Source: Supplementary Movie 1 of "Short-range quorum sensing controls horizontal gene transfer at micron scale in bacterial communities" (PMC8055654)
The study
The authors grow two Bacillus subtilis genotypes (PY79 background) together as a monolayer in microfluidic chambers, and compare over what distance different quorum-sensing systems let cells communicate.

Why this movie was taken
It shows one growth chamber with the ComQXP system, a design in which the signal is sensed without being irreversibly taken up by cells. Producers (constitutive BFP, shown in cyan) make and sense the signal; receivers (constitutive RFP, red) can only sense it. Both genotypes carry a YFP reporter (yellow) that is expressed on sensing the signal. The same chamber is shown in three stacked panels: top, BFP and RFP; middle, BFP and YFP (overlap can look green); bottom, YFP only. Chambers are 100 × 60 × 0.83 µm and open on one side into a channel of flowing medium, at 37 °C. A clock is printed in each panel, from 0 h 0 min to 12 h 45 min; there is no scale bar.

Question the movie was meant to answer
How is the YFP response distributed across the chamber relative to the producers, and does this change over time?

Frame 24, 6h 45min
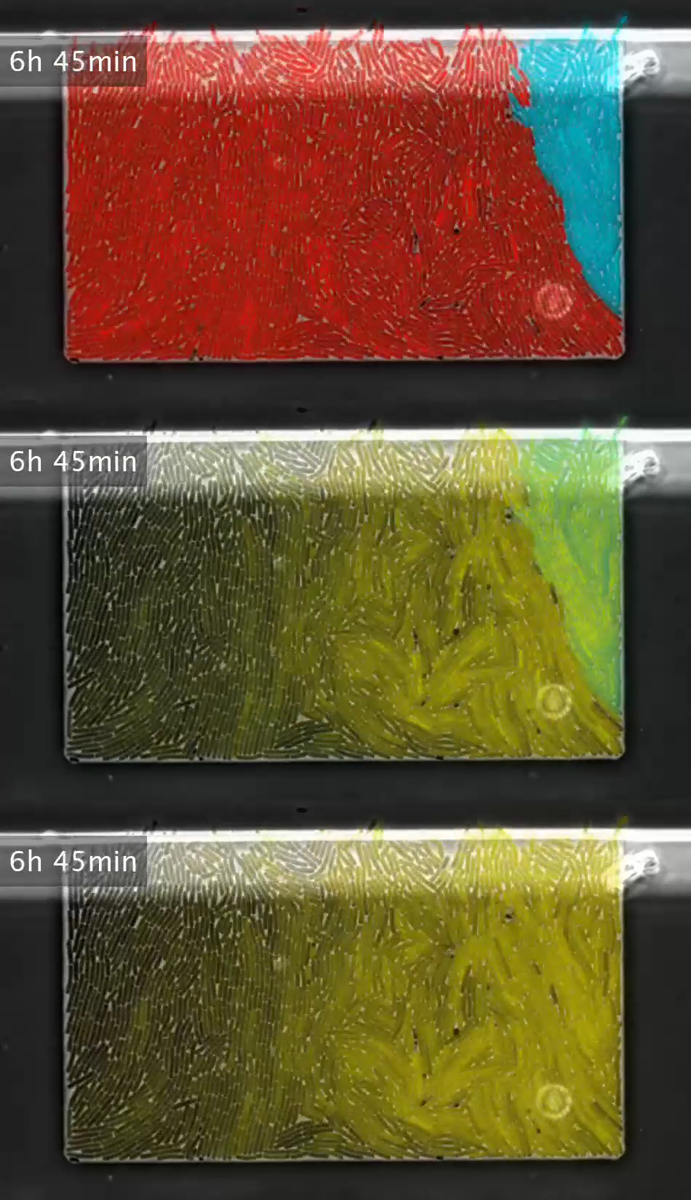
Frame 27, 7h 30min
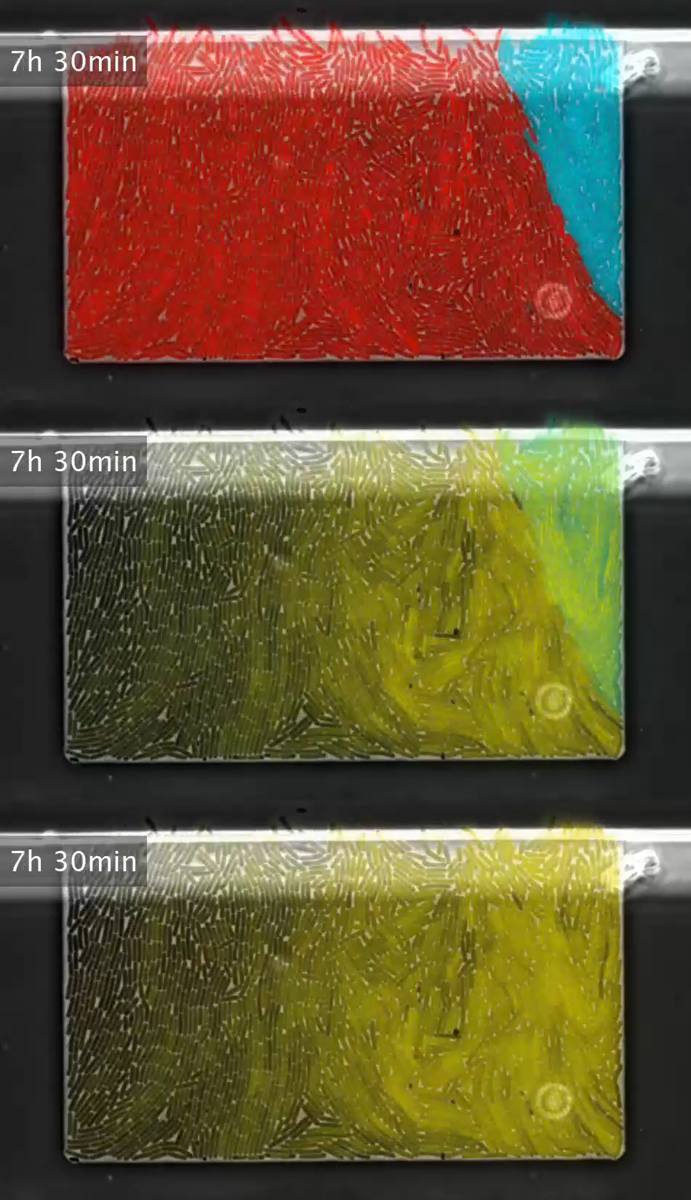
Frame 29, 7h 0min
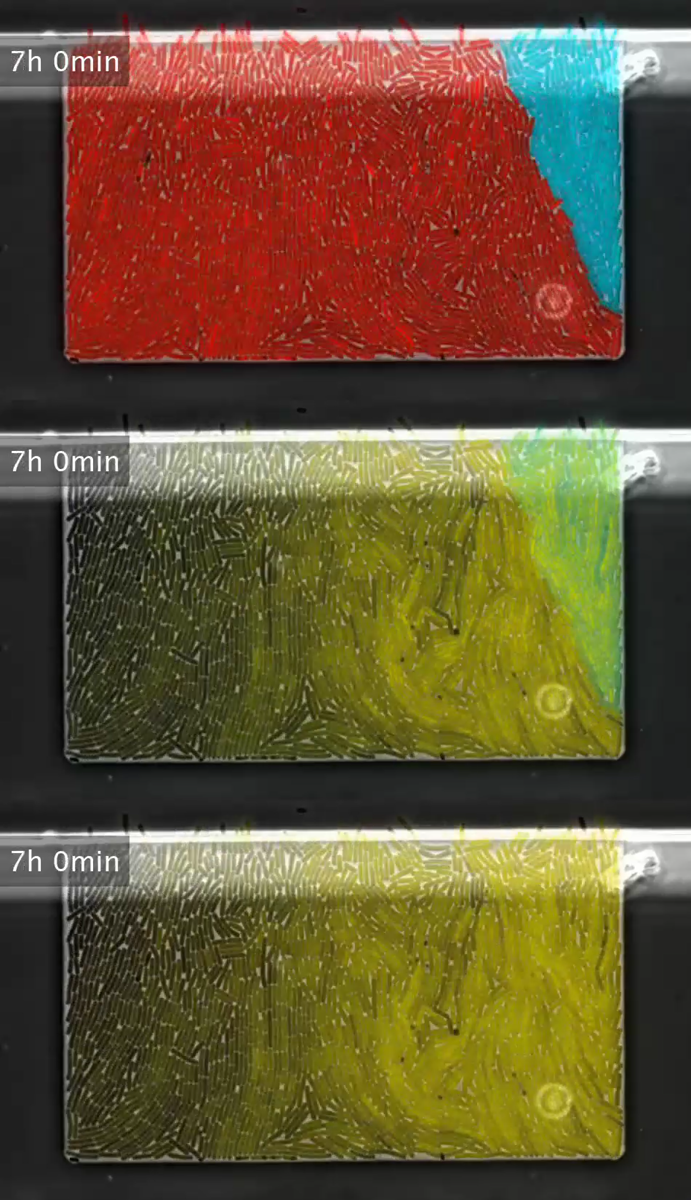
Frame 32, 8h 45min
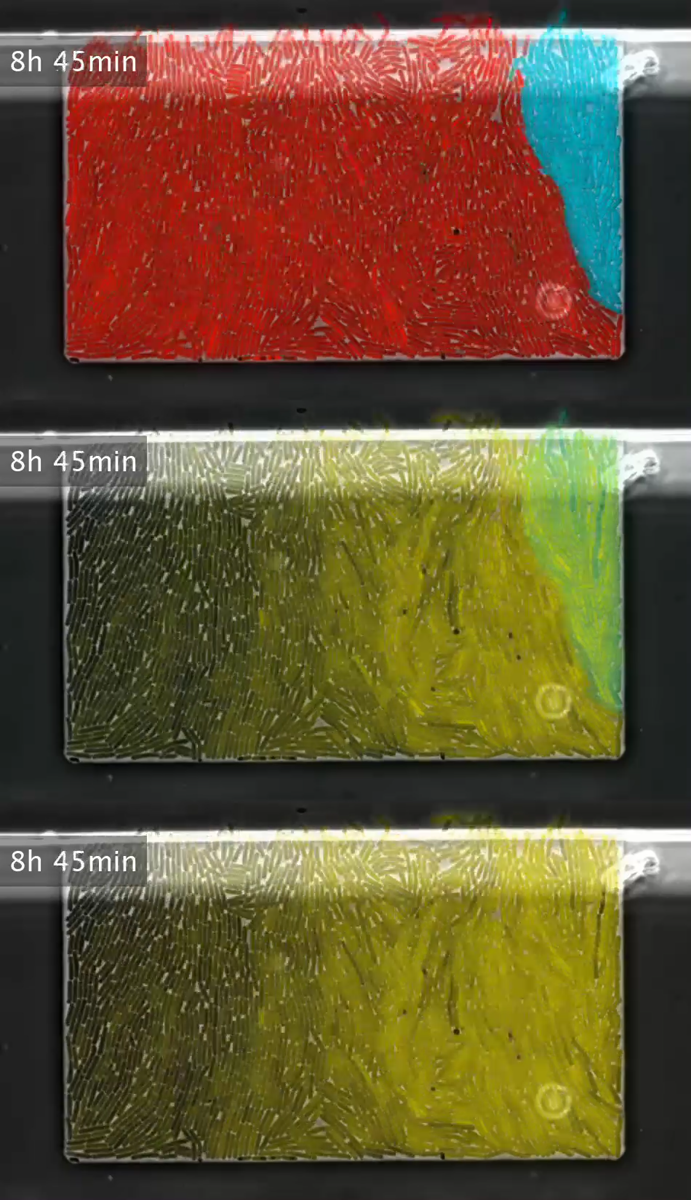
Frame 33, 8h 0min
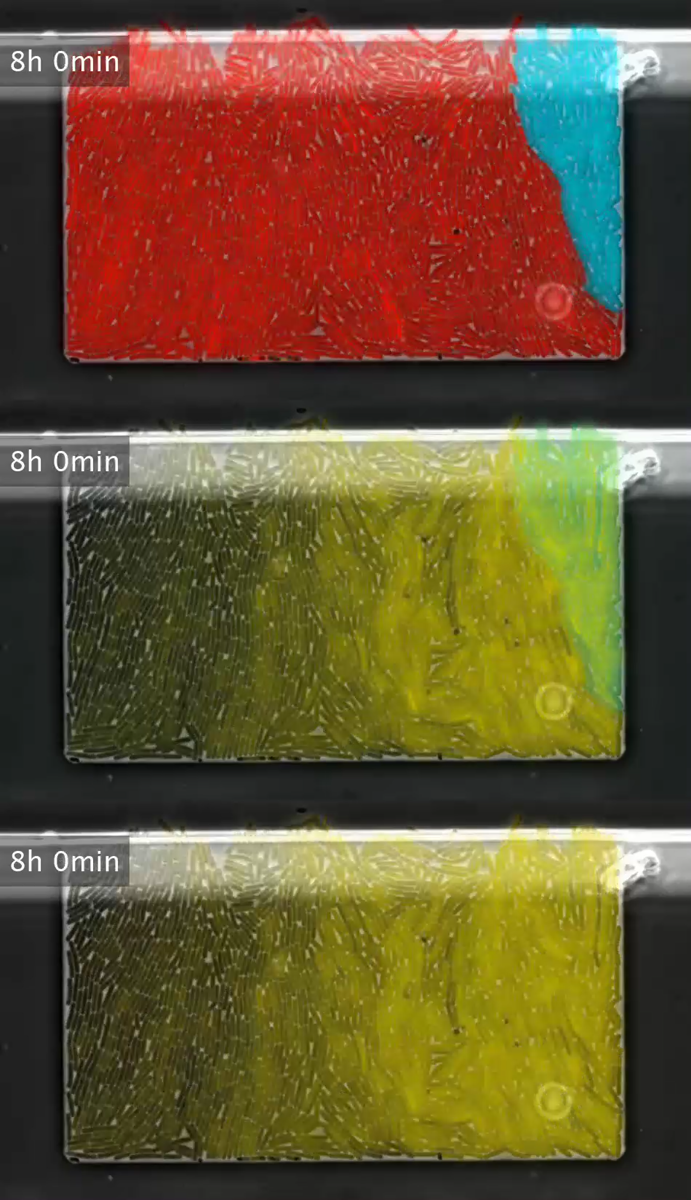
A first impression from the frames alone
A poor-responder receiver lineage persists for hours among strongly responding neighbours. Seen: a small group of low-YFP receivers appears near the fixed dark body, stretches into a file, partly breaks up, then regrows as a continuous dark file beside bright cells on both sides. It keeps its RFP. Established: neighbours one cell width apart should meet nearly the same diffusing ComX. Inference: the defect lies in the cells (ComP/ComA mutation, reporter loss, or a heritable low state) and not in signal supply. A heritable non-responding state that keeps its place within a responsive community would matter for quorum-sensing heterogeneity and for possible non-responder 'cheats'.

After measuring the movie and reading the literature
A dim-reporter bacterial line held behind an obstacle
In one chamber, a one-cell-wide line of signal-receiving bacteria stayed dim in the quorum-sensing reporter for over four hours beside bright neighbours, probably because a speck holds back one dim cell whose descendants stream away from it; why that cell is dim is untested.

What the movie cannot test comes first: there is one dim file, at one obstacle, in one chamber, with 15 min steps. Cells cannot be formally tracked, sequenced or re-exposed to signal.

The file itself is real. A one-cell-wide line of receivers runs outward from a fixed dark body late in the movie. Its reporter signal is 0.63-0.73 of its flanks in 15 of 15 frames from 34 to 48. At 60 other starting points the same tracing gives a median of 0.91, and its longest run below 0.75 is 2 frames, against 15 at the body. RFP is not lost; it exceeds the null's 95th percentile in 12 of 18 frames. Dead rods lose both colours, so these are intact cells and not a shadow.

Why does the line stay put? Growth pushes cells outward, but a cell caught at the body stays and its descendants stream behind it. By eye, a dim cell sits under the body in frames 23-28 and swings into its wake in 29-31. The dim run then lengthens from 27 to 141 px by frame 42. Movie 5 shows the same mechanics with blue producers caught at a pillar. Staying in place therefore needs no special biology.

Is the dimness in the cells or in the place? Probably in the cells. The same wake held a bright group in frames 18-25, and the file does not brighten with distance from the body (slope 0.014 +/- 0.029 per 100 px). Against this, only one bright group was seen, and more than one dim group passed near the body. I put cell-carried dimness at about 70%.

The cause is open. The receiver carries inducible comP and a PsrfA-3xYFP reporter, so reduced sensing, loss of YFP copies, slow expression memory or altered physiology would look alike. Raised RFP hints that more than the quorum response may differ. 'Non-responder' is too strong, because dead rods read about as dim as the file and the true level is hidden. Cheating is untested.

The paper uses this movie for communication range. Its Fig. 2b shows dim lanes and low single cells that the passages read do not mention; Supplementary Figs 8 and 10 do not address them. The nearest opened paper finds lineage-correlated quorum response in P. aeruginosa; srfA heterogeneity in B. subtilis was called limited. What remains new is one persistent example, of modest interest.

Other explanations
Shares are rough judgements. A-C divide the 70%; D-E the rest.
A. Genetic change (about 30%). For: stable; receiver has Phyperspank-comP and PsrfA-3xYFP, so lower ComP, altered ComA, or loss of YFP copies would give a dim RFP-positive clone. Against: dimness seems to deepen from frame 33 to 36-41; no sequence. Reporter damage would mean no sensing defect.
B. Slow non-genetic expression memory (about 25%). For: graded dim and bright lanes elsewhere, and similar lanes in Fig. 2b. Against: nothing decisive; only about 2.5 length doublings followed.
C. Altered physiology passed on by a trapped cell (about 15%). For: RFP raised in 12 of 18 frames beyond the null 95th percentile. Against: the file lengthens; chamber-wide RFP is also slightly higher where YFP is low, so raised RFP may simply accompany low YFP.
D. Local effect of the body on any cell there (about 15%). For: two dim groups and dim cells in frames 15-16 near it. Against: bright wake in frames 18-25; no downstream recovery, although slow recovery could be missed.
E. Several unrelated dim cells in turn (about 15%). For: frames 21-30 hold more than one dim group. Against: 15 consecutive frames of one anchored file, against a null maximum of 2.
F. Video or display artefact: rejected by 60-point null and static scene.

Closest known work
Nearest opened: PMC11246452 (passages), P. aeruginosa LasR in a mother machine. Same: cells given the same signal differ, and heterogeneity correlates with lineage history. Differs: species, receptor, and signal applied by flow. Left as new: one example of a persistently dim ComQXP receiver file in a monolayer, held by an obstacle.
PMC7794433 (opened, passages): B. subtilis comQ-yfp / srfA-cfp snapshots; limited heterogeneity, rare hyperproducers; no lineages.
PMC8055654 (source, opened): Fig. 2b shows lanes and low points, not persistence.
PMC4771773 (not opened, seen): facultative cheating in quorum sensing; not tested here.

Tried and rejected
Optical shadow: RFP not lowered, in fact raised.
Wake position as sole cause: bright wake in frames 18-25, one group only.
Chance dark path: 60-point null.
Drift: 0.2 px or less.
Response fraction above the far-wall background (0.51-0.65): not used, since dead rods read nearly as dim as the file. Two of five hand-placed rod readings missed a rod and were dropped.
Known-BFP streaks in Movie 5 as a floor: 0.31 in frames 5-8 but about 1.0 in frames 56-72; no usable floor.
Dead-speck tracking for neighbours' flow rate: too few detections, so file growth was not compared with neighbours.

